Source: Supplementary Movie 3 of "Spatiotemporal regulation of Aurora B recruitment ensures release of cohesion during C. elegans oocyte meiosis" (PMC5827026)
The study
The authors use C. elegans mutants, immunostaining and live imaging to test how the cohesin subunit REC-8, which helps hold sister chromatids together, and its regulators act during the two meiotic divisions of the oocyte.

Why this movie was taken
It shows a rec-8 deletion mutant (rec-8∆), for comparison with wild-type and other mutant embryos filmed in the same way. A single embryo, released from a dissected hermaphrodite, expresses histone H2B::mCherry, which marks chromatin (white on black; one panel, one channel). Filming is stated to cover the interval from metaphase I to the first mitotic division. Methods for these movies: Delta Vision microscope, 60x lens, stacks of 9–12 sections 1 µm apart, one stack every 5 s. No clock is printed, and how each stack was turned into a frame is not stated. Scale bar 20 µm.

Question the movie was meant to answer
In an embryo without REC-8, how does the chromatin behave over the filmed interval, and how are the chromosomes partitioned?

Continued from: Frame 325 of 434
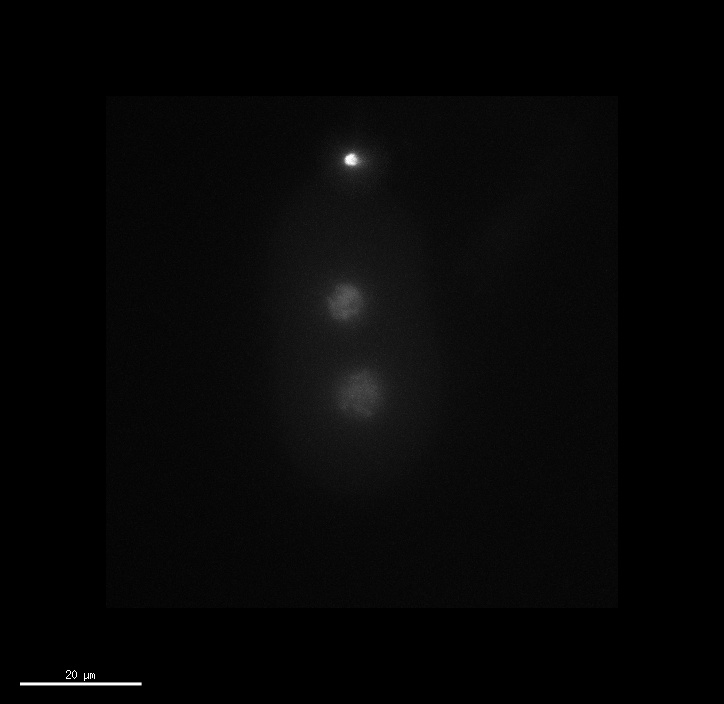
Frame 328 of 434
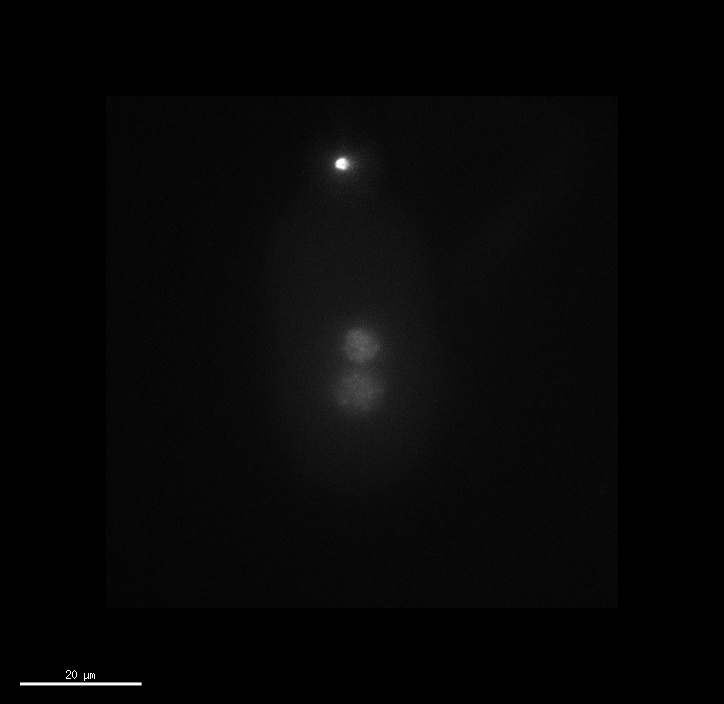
The pronuclei have all but met, and the maternal pronucleus did nearly all the travelling. Their centres close from about 15 to 7.3 µm, roughly the sum of their radii, leaving only a thin dark seam between the H2B masses. The envelopes are unlabelled, so contact is inferred. The maternal pronucleus covers most of its 7 µm in the first two steps and then nearly stops, as expected once it reaches the sperm asters and its partner. The paternal pronucleus moves inward by less than 1 µm.

Those steps of about 4 µm imply some 45 µm/min if the nominal 5 s holds, which is implausibly fast even for dynein-driven migration, strengthening the suspicion of missing time points. Meeting occurs about 60% of the way along the egg toward the posterior, broadly as in wild type.

Paternal H2B briefly resolves into threads, supporting prophase condensation; the later softening is probably focus. The maternal pronucleus arrives as one body, leaving only the compact polar-body chromatin behind.

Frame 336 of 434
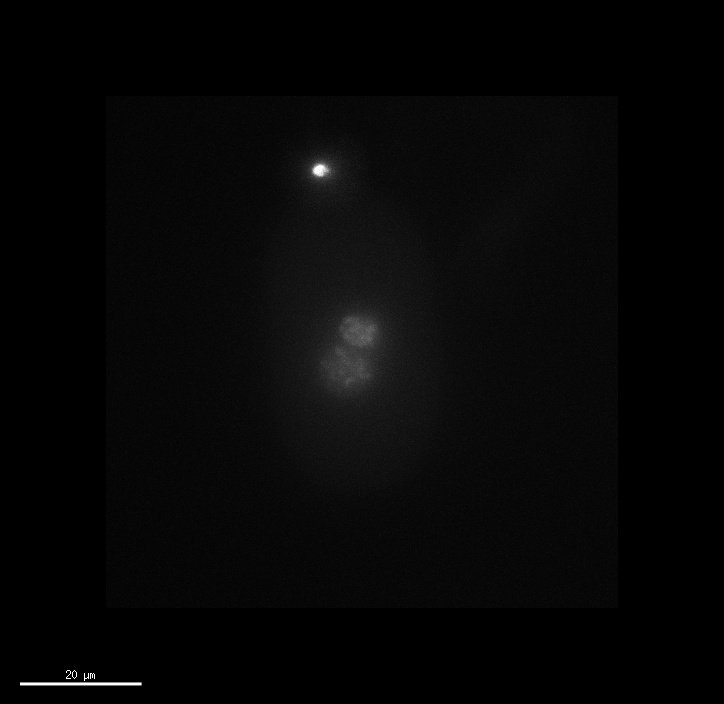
The pronuclei have pressed together, and the pair is now moving back toward the egg centre, the usual prelude to first spindle assembly. Their centres close from about 7.6 to 6.5 µm, mostly by frame 331, and the maternal pronucleus flattens slightly against its partner. The pair then moves roughly 3 µm anteriorly while the egg's faint outline stays put, with the paternal pronucleus now covering more ground than the maternal one.

In wild type, cortical and cytoplasmic dynein pulling on the paired asters centres this complex and turns it about 90° to place the centrosomes on the long axis. The line joining the pronuclei tilts by nearly 20°, mainly in the last few frames, and may mark the start of that turn. However, the polar-body chromatin also shifts about 3.5 µm sideways, so slight egg rolling could contribute; the asters are unlabelled.

H2B resolves into clearer threads in both pronuclei, consistent with synchronous late-prophase condensation. The parental genomes remain separate.

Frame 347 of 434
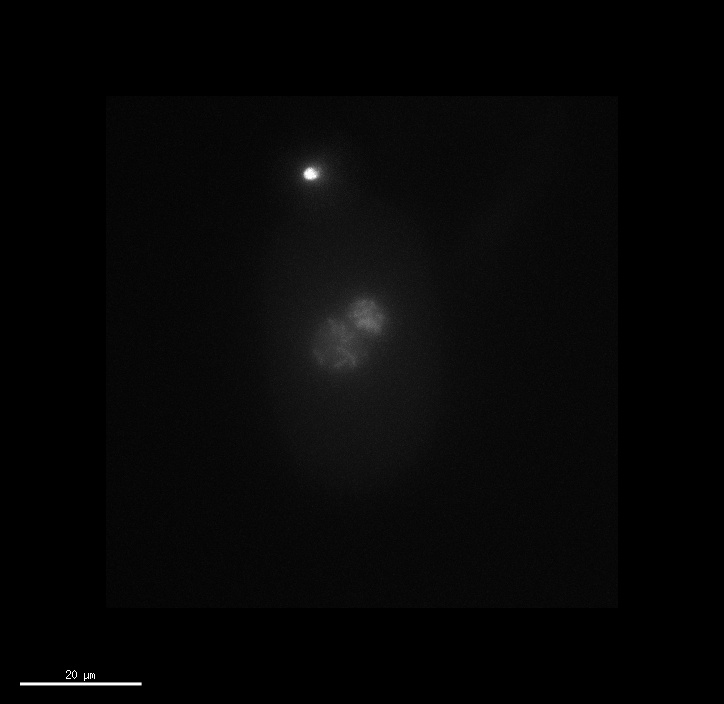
The joined pronuclei are centring and rotating together, which should set the first mitotic spindle along the egg's long axis. In a nominal 55 s, the pair moves about 3 µm anteriorly to roughly mid-egg, while the line joining the nuclei turns progressively from about 20° to 45° off that axis. Their centres stay about 6.5 µm apart.

This supports the earlier suggestion of a real turn: their offset along the egg's length shrinks from about 6 to 5 µm, which rolling about that axis could not do. The polar-body chromatin drifts less than 2 µm, so some rolling may add to it. In wild type, the centrosomes sit beside the seam between the pronuclei, and dynein pulling on their asters drives this turn; both are unlabelled here.

Paternal H2B shows longer, sharper threads and maternal H2B remains densely clumped, consistent with late prophase. A dark seam persists, with no mixing of the genomes, so there is no sign yet of chromosomes gathering on a spindle.

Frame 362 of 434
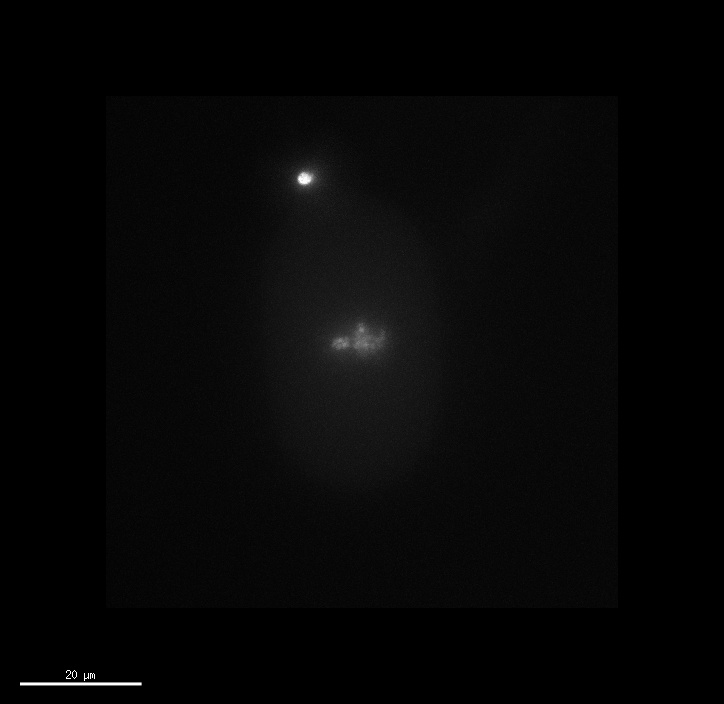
The embryo has entered its first mitosis. In a nominal 75 s, the joined genomes finish turning across the egg's long axis, mostly by frame 352, and begin congressing onto one spindle. The turn therefore looks complete, setting up division along that axis.

Paternal chromatin changes first: its threads become separate rods, its nuclear haze disappears, and by frame 355 it gathers from about 9 to 4 µm across. The egg's H2B haze becomes clearer meanwhile, as expected if envelope breakdown frees unbound histone. The maternal group stays round and lobed at about 6 µm until frame 359, then flattens. The groups now lie side by side in a ragged band about 9 µm long, with maternal bodies still projecting off it, so this is probably prometaphase.

The condensed maternal mass is clearly larger than the paternal one, reversing their pronuclear sizes. Focus may contribute, but this favours a diploid maternal set, about 12 chromosomes against six paternal, as expected if the second polar body failed. Overlap prevents counting.

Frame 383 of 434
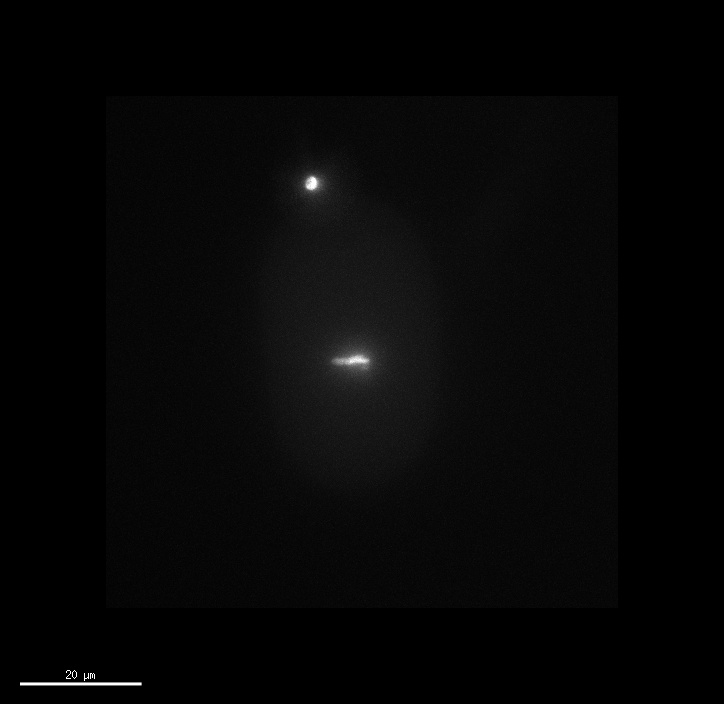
The embryo has drawn both parental genomes onto one metaphase plate, ready to divide along its long axis. In a nominal 105 s, the ragged band shortens from about 9 to 6 µm and becomes an edge-on plate just over 1 µm thick. The paternal end flattens early, while maternal chromosomes congress later. A maternal tail still projects posteriorly until frame 379, then joins the plate by frame 383, with no separated sets yet.

This shows that retained chromatids can align once replicated. In other work, mitotic sisters are held by SCC-1 cohesin, so REC-8 isn't needed here. The maternal side remains thicker and brighter, modestly supporting its extra-chromosome inference, though overlap and focus limit this.

The plate also moves steadily about 3 µm toward the posterior, while the egg outline stays put. This fits wild-type posterior spindle displacement, driven by stronger posterior cortical dynein pulling, although neither spindle nor dynein is labelled.

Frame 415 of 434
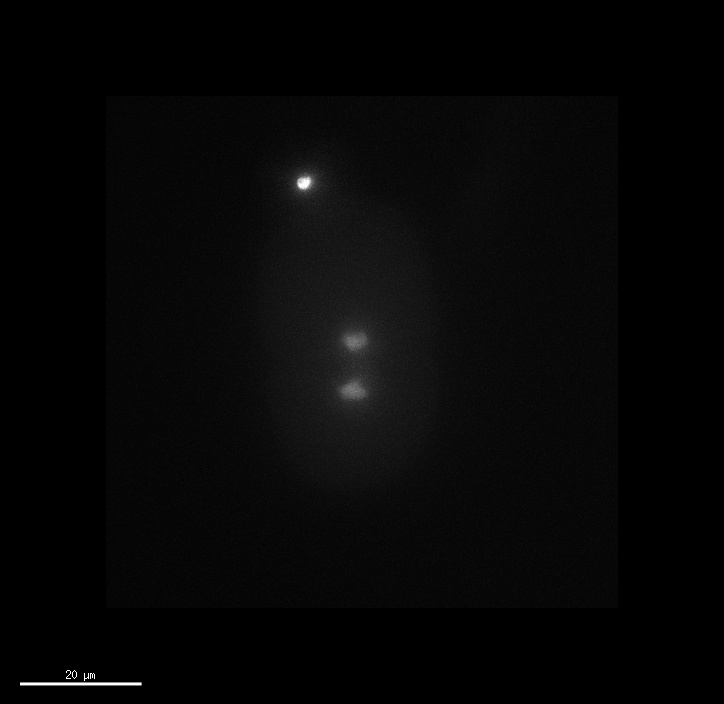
The embryo divides its combined genomes in mitotic anaphase and begins telophase. By frame 388 the plate has split into two thin, parallel sets about 2 µm apart, as expected if separase cuts SCC-1 cohesin and holocentric sisters part along their whole length. Separation runs at about 5 µm/min up to frame 394, then slows to under 2 µm/min, reaching about 8 µm. At first the posterior set does nearly all the moving, then the anterior set moves away anteriorly. This suggests early posterior-biased cortical pulling, followed by elongation, though the spindle is unlabelled.

Both sets swell from thin plates to hazy masses about 4 by 3 µm and dim, consistent with decondensation and probably nuclear envelope reassembly. They remain similar in size, with no persistent bridge or laggard visible. The extra maternal chromatids inferred earlier therefore seem to segregate evenly once replicated, unlike in meiosis II, though H2B can't count them. The polar-body chromatin stays compact and undivided.

From about frame 404 the egg's H2B haze dents slightly, about 0.5 µm on each side, level with the gap between the sets. This is probably the start of a cleavage furrow, placed where midzone and aster signals would direct it.

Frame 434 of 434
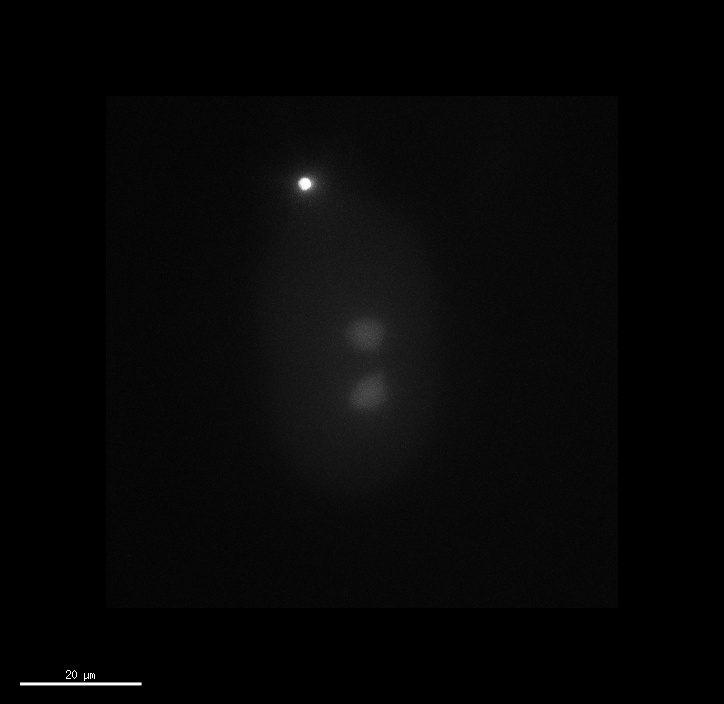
The embryo is completing telophase by rebuilding a nucleus around each chromatin set. In a nominal 95 s, both masses swell from about 4 by 3 µm to roughly 6 µm across, becoming smoother and dimmer, as expected when chromatin decondenses inside a new, importing envelope. They remain matched in size, with no trailing fragment or micronucleus visible, supporting an even mitotic partition.

Their centres part only from about 8 to 9.3 µm, so spindle elongation is nearly over. Both nuclei also shift about 2 µm sideways together, probably through movement inside the egg or slight rolling. The furrow, however, stalls: nearly 4 min after anaphase onset the egg's outline is still dented by less than 1 µm on each side, and one side has begun to smooth out. The htp-1 mutant embryo filmed the same way is already indented by 3-4 µm within about 90 s, so cytokinesis here is probably delayed or failing. Extra chromosomes or light damage are possible causes, but membrane, midzone and myosin are unlabelled.

The polar-body chromatin stays compact and undivided. Across the movie, this embryo shows one clear meiotic partition, no resolvable second one, then apparently orderly chromosome segregation in mitosis, consistent with sisters having separated at anaphase I.

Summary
H2B::mCherry follows maternal and sperm chromatin in one rec-8∆ egg. Times assume 5 s per frame; recording breaks are likely, so real intervals may be longer. Without REC-8, other work shows that COH-3/4 cohesin holds sisters together until anaphase I (PMC4174578). Here the maternal group splits into two similar sets at about 3–4 min, and these part cleanly to 6 µm by 8 min. One set becomes a compact body, probably the first polar body. The retained set opens into at least eight or nine bodies by about 13 min, then gathers without visibly dividing. From about 15–16 min the sperm chromatin swells, and from about 17 min the retained set decondenses too, forming one maternal pronucleus. A pseudocleavage waist appears near 20 min, deepens until about 24 min and is gone by 27 min. The pronuclei migrate from about 24 min and meet near 27 min, then centre and rotate. Both genomes share a plate by 32 min, which splits at once. Two matched nuclei re-form by 36 min, but the cleavage furrow stays shallow. Spindle, dynein and membranes are unlabelled, so the forces and polar-body extrusion are inferred.

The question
Maternal chromatin undergoes one clear meiotic partition into two similar sets (frames 40–99). The retained set loosens, gathers and decondenses with no second partition (frames 100–230). It stays distinguishable from the polar body, because it dims and spreads while that body stays bright and compact; only brief overlaps, mainly frames 209–213 and again from about 223 to 240, could hide a small fragment. A single maternal pronucleus then leaves one compact body behind (frames 276–328), so the second polar body almost certainly failed. The wild-type embryo filmed the same way differs: its retained set splits into two sets about 3 to 5 µm apart, and it ends with two compact bodies beside its pronucleus. In other rec-8 embryos, metaphase II chromatids sit in an apolar microtubule cloud and don't form two masses (PMC9632809), a likely cause here. The condensed maternal mass carries roughly 2.5 times the paternal H2B (frames 354–357), which favours a diploid maternal set. Mitosis then partitions the combined chromatin evenly (frames 383–434). All this fits sisters separating at anaphase I, but H2B can't distinguish sisters from homologs or count chromosomes, and one embryo can't show how typical it is.

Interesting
1. Maternal chromatin forms the smaller pronucleus but the larger condensed mass (frames 310–362). Pronuclear size may follow import or assembly time more than DNA content. The htp-1 mutant embryo, which also skips the second division, shows a similarly small, bright maternal pronucleus. I'm fairly sure of the reversal, less of its cause, because the thin stack may cut off part of each nucleus. Measure volumes and import in 3D, with chromosome FISH for ploidy, against wild type.

2. Paternal chromatin resolves into rods and gathers before maternal chromatin flattens onto the plate (frames 347–379). Extra maternal chromosomes, later envelope breakdown or centrosome access could delay the maternal set. My confidence in the order is moderate; wild type may show some asynchrony too. Film lamin, tubulin and H2B in both genotypes.

3. Chromosomes segregate evenly in mitosis, but the furrow dents each side by less than 1 µm and doesn't deepen for 2.5 min (frames 404–434). The htp-1 mutant embryo furrows 3–4 µm deep within about 90 s of anaphase. Excess chromosomes, a weak midzone or light damage could stall it. My confidence in the stall is moderate, its cause unknown. Film a membrane marker with myosin and H2B in many rec-8∆ embryos, with lower light as a control.

